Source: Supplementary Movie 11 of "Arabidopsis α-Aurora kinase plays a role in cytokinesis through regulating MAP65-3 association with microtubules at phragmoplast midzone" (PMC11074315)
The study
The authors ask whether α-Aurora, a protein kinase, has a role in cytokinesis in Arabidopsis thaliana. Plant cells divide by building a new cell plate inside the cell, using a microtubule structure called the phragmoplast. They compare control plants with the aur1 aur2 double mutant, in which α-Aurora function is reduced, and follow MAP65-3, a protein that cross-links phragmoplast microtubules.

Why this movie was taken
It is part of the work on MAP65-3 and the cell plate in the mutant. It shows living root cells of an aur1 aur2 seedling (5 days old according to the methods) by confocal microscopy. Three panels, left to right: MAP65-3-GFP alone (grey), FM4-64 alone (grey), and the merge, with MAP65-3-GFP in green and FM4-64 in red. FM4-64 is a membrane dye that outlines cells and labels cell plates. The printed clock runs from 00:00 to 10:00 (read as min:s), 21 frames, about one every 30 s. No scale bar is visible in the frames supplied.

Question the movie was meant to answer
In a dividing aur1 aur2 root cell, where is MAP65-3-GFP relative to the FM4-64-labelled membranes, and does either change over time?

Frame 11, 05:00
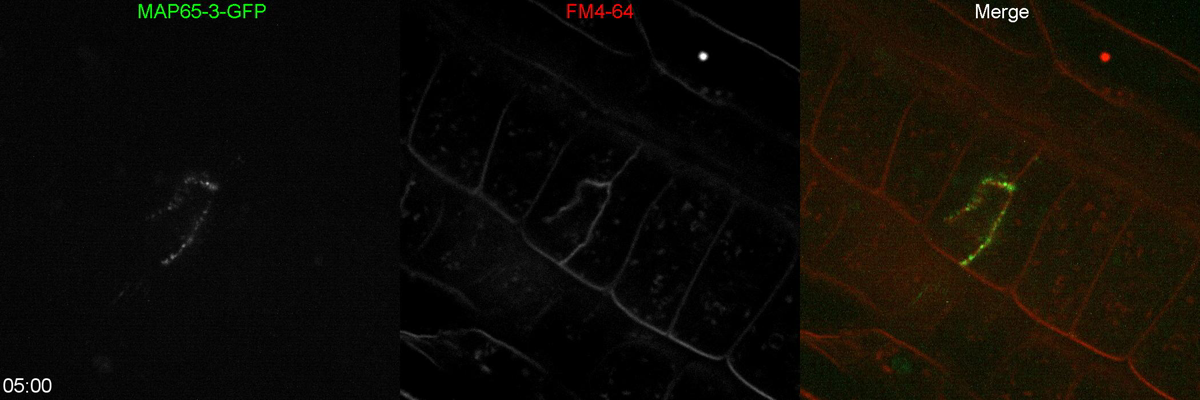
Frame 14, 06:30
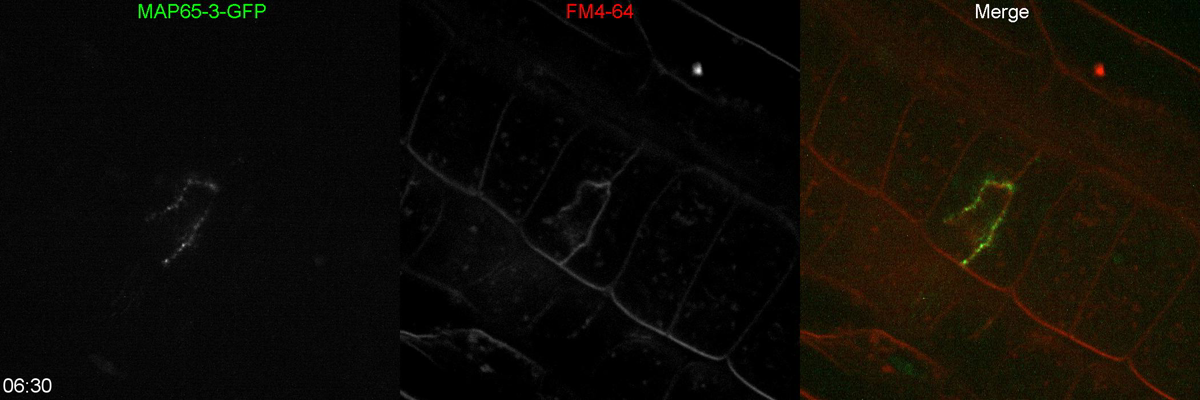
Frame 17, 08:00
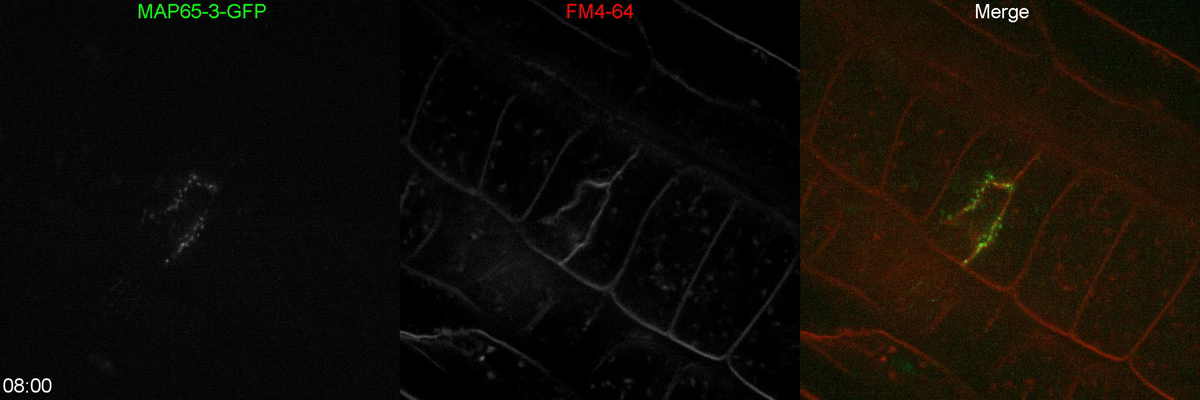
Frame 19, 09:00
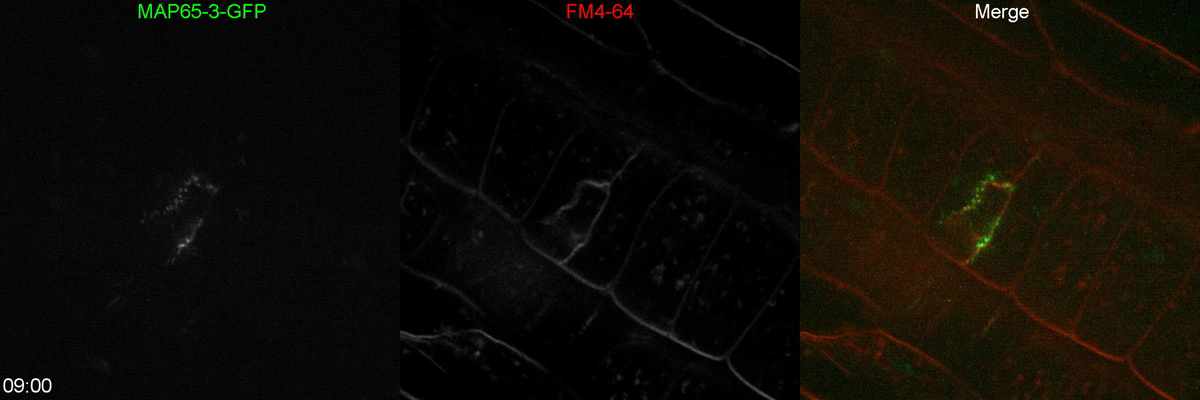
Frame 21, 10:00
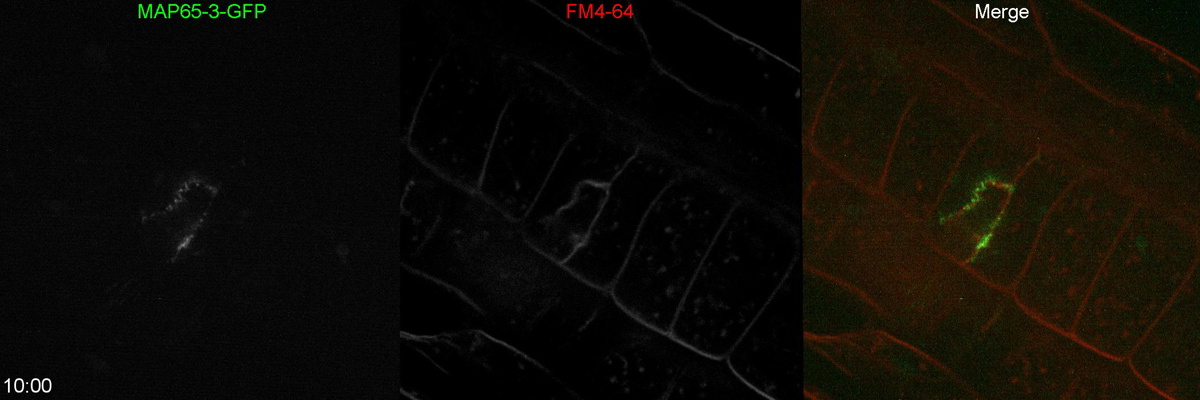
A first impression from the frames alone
A compact MAP65-3 patch and an FM4-64 accumulation form together on the already built plate. Seen: FM4-64 haze appears in the angle beside the lower bend and condenses into a spot by about 09:00. Beside it, flanking MAP65-3 beads give way to one compact patch, the brightest MAP65-3 site by 09:00 and still present at 10:00. Inference: retained MAP65-3 may keep or rebuild a local overlap zone that gathers vesicles at a place where the plate should be finished, making the site a possible start of a second branch. The opposite order is also possible: a membrane fold may trap MAP65-3. A sheet folding into this optical section would look similar.

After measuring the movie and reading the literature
Cross-linker patch and membrane haze brighten at bend
In one dividing mutant root cell, a microtubule cross-linking protein gathers at a bend in the new wall while dye-stained membrane brightens beside it, but the membrane is more likely part of an already folded sheet crossing the image plane than a new branch starting.

First, the limits. This is one event in one cell, seen in one optical plane. The tests that would decide it, a z-stack with microtubule and vesicle markers, cannot be run. The two other FM4-64 movies do not show it (0 of 2).

A plant cell divides by building a membrane plate outward, using microtubules cross-linked by MAP65-3. Where the plate is finished, MAP65-3 should leave. In this aur1 aur2 cell the plate is branched and keeps MAP65-3. The first reader saw a MAP65-3 patch and a membrane-dye spot form together at a bend, and proposed a second branch starting.

The co-brightening is in the pixels. From 04:30 to 10:00 MAP65-3 doubles at the bend (21 to 43) while the bead at the parent wall falls from 25 to 3 and the plate total drops only slightly. FM4-64 in the angle, relative to the bleaching plate, rises from 0.28 to 0.92. Neither leads. Indices of focus from the whole tissue and from nearby walls do not absorb the trend.

Several measurements speak against the proposed story. A reticulate haze with weak MAP65-3 filled the pocket between branch and plate from the first frames, well above the mirrored region. When the plane shifted at 03:30-04:00 the haze collapsed, the plate looked nearly straight, the wall bead was lost and the bend was already bright. Angle FM4-64 stepped up as the plane shifted back. Later, haze fans from branch tip and bend toward each other. Nothing elongates by 10:00.

The simplest reading is a folded sheet cut obliquely, with MAP65-3 lingering where it folds. Sheet continuity is inferred. Pure refocus fits less well: the FM4-64 spot was absent in the shifted plane, and the junction, brightest there, was dim late. A local tilt remains possible.

In the other FM4-64 movies MAP65-3AA brightens transiently at the feet of a plate hump, and MAP65-3DD stays mainly at the edges; a scan found no joint rise. These are mutant proteins, one cell each, and the scan's sensitivity was not proven on this movie.

Fig. 5f prints this cell at 07:30 and 08:30 with patch and haze visible but unremarked; its arrowhead is on the original junction. Fig. 6j and Fig. 7 show no such patch. In sac9-3, the nearest published case, microtubules re-engage 2-3 um from the fusion site beside persistent MAP65-3 and a branch follows. Here the patch is about 4 um from the wall by an approximate scale.

Verdict: co-brightening confirmed in one cell; onset corrected; cause undecided, and a second branch unlikely on this evidence.

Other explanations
1. Focus or local tilt drift alone (about 20%).
For: refocus in frames 8-9 gives the bright bend and lost corner; FM4-64 steps up on refocus at frame 10; the parental wall at the corner weakens relative to other walls, 2.15 -> 1.72; slow local drift.
Against: no FM4-64 spot in the frame 8-9 plane; the junction, brightest there (55-61), is 15 late; the trend survives both focus indices.

2. Phragmoplast re-engagement starting a second branch (about 12%).
For: joint growth; site about 4 um from the plate's fusion site (scale read by eye from the Fig. 5f bar), near the 2-3 um reported in sac9-3.
Against: nothing elongates by 10:00; membrane was already in the pocket; no arriving vesicle was tracked; 0 of 2 other movies. Microtubules and vesicles: untested.

3. Endosome or dye-positive cluster parked in the angle (about 5%).
For: FM4-64 puncta are common.
Against: the maximum stays within a few pixels of (176,236) in frames 15-20 while other puncta change.

4. Bleaching or display scaling (under 1%): raw angle FM4-64 rises while walls bleach.

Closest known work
PMC10355833 (Sci Adv 2023; passages opened). Same: MAP65-3-GFP persists near the end of an attached plate, and branches emerge from the inner side of that domain, with microtubules re-engaging about 2-3 um from the fusion site (N=3) and KNOLLE on the branch. PI(4,5)P2-rich endosomes near the leading edge are offered as an alternative. Differs: sac9-3 mutant, a persisting domain rather than one that brightens, branches followed to attachment, no FM4-64 co-accumulation in the passages read.

PMC11074315 (source; passages opened). Same cell and MAP65-3 persistence at branch sites. Differs: this second site is not described.

PMC7866812 (katanin mutant plate and wall defects; not opened, search abstract only).

Left as new: in 1 cell, timed co-brightening of MAP65-3 and FM4-64 at a bend away from the original junction.

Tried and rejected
- One signal leading: no usable lag.
- Simple loss of neighbours around a constant patch: rejected within this plane, as the bend doubles.
- Gross refocus in frames 10-21: no comparable jump; tissue-wide and local focus indices do not absorb the trend. Local tilt cannot be tested.
- Bead sliding from corner to bend: the corner bead fades roughly in place on the kymograph.
- Same event in S16 and S17: not found by eye or scan.
- S10 kymograph: tracks drift with the cell; no membrane channel, no equivalent claimed. S9 viewed: MAP65-3 concentrates at the phragmoplast ends, with only faint signal in the interior.
- Channel offset as evidence of sidedness: rejected, it is global.

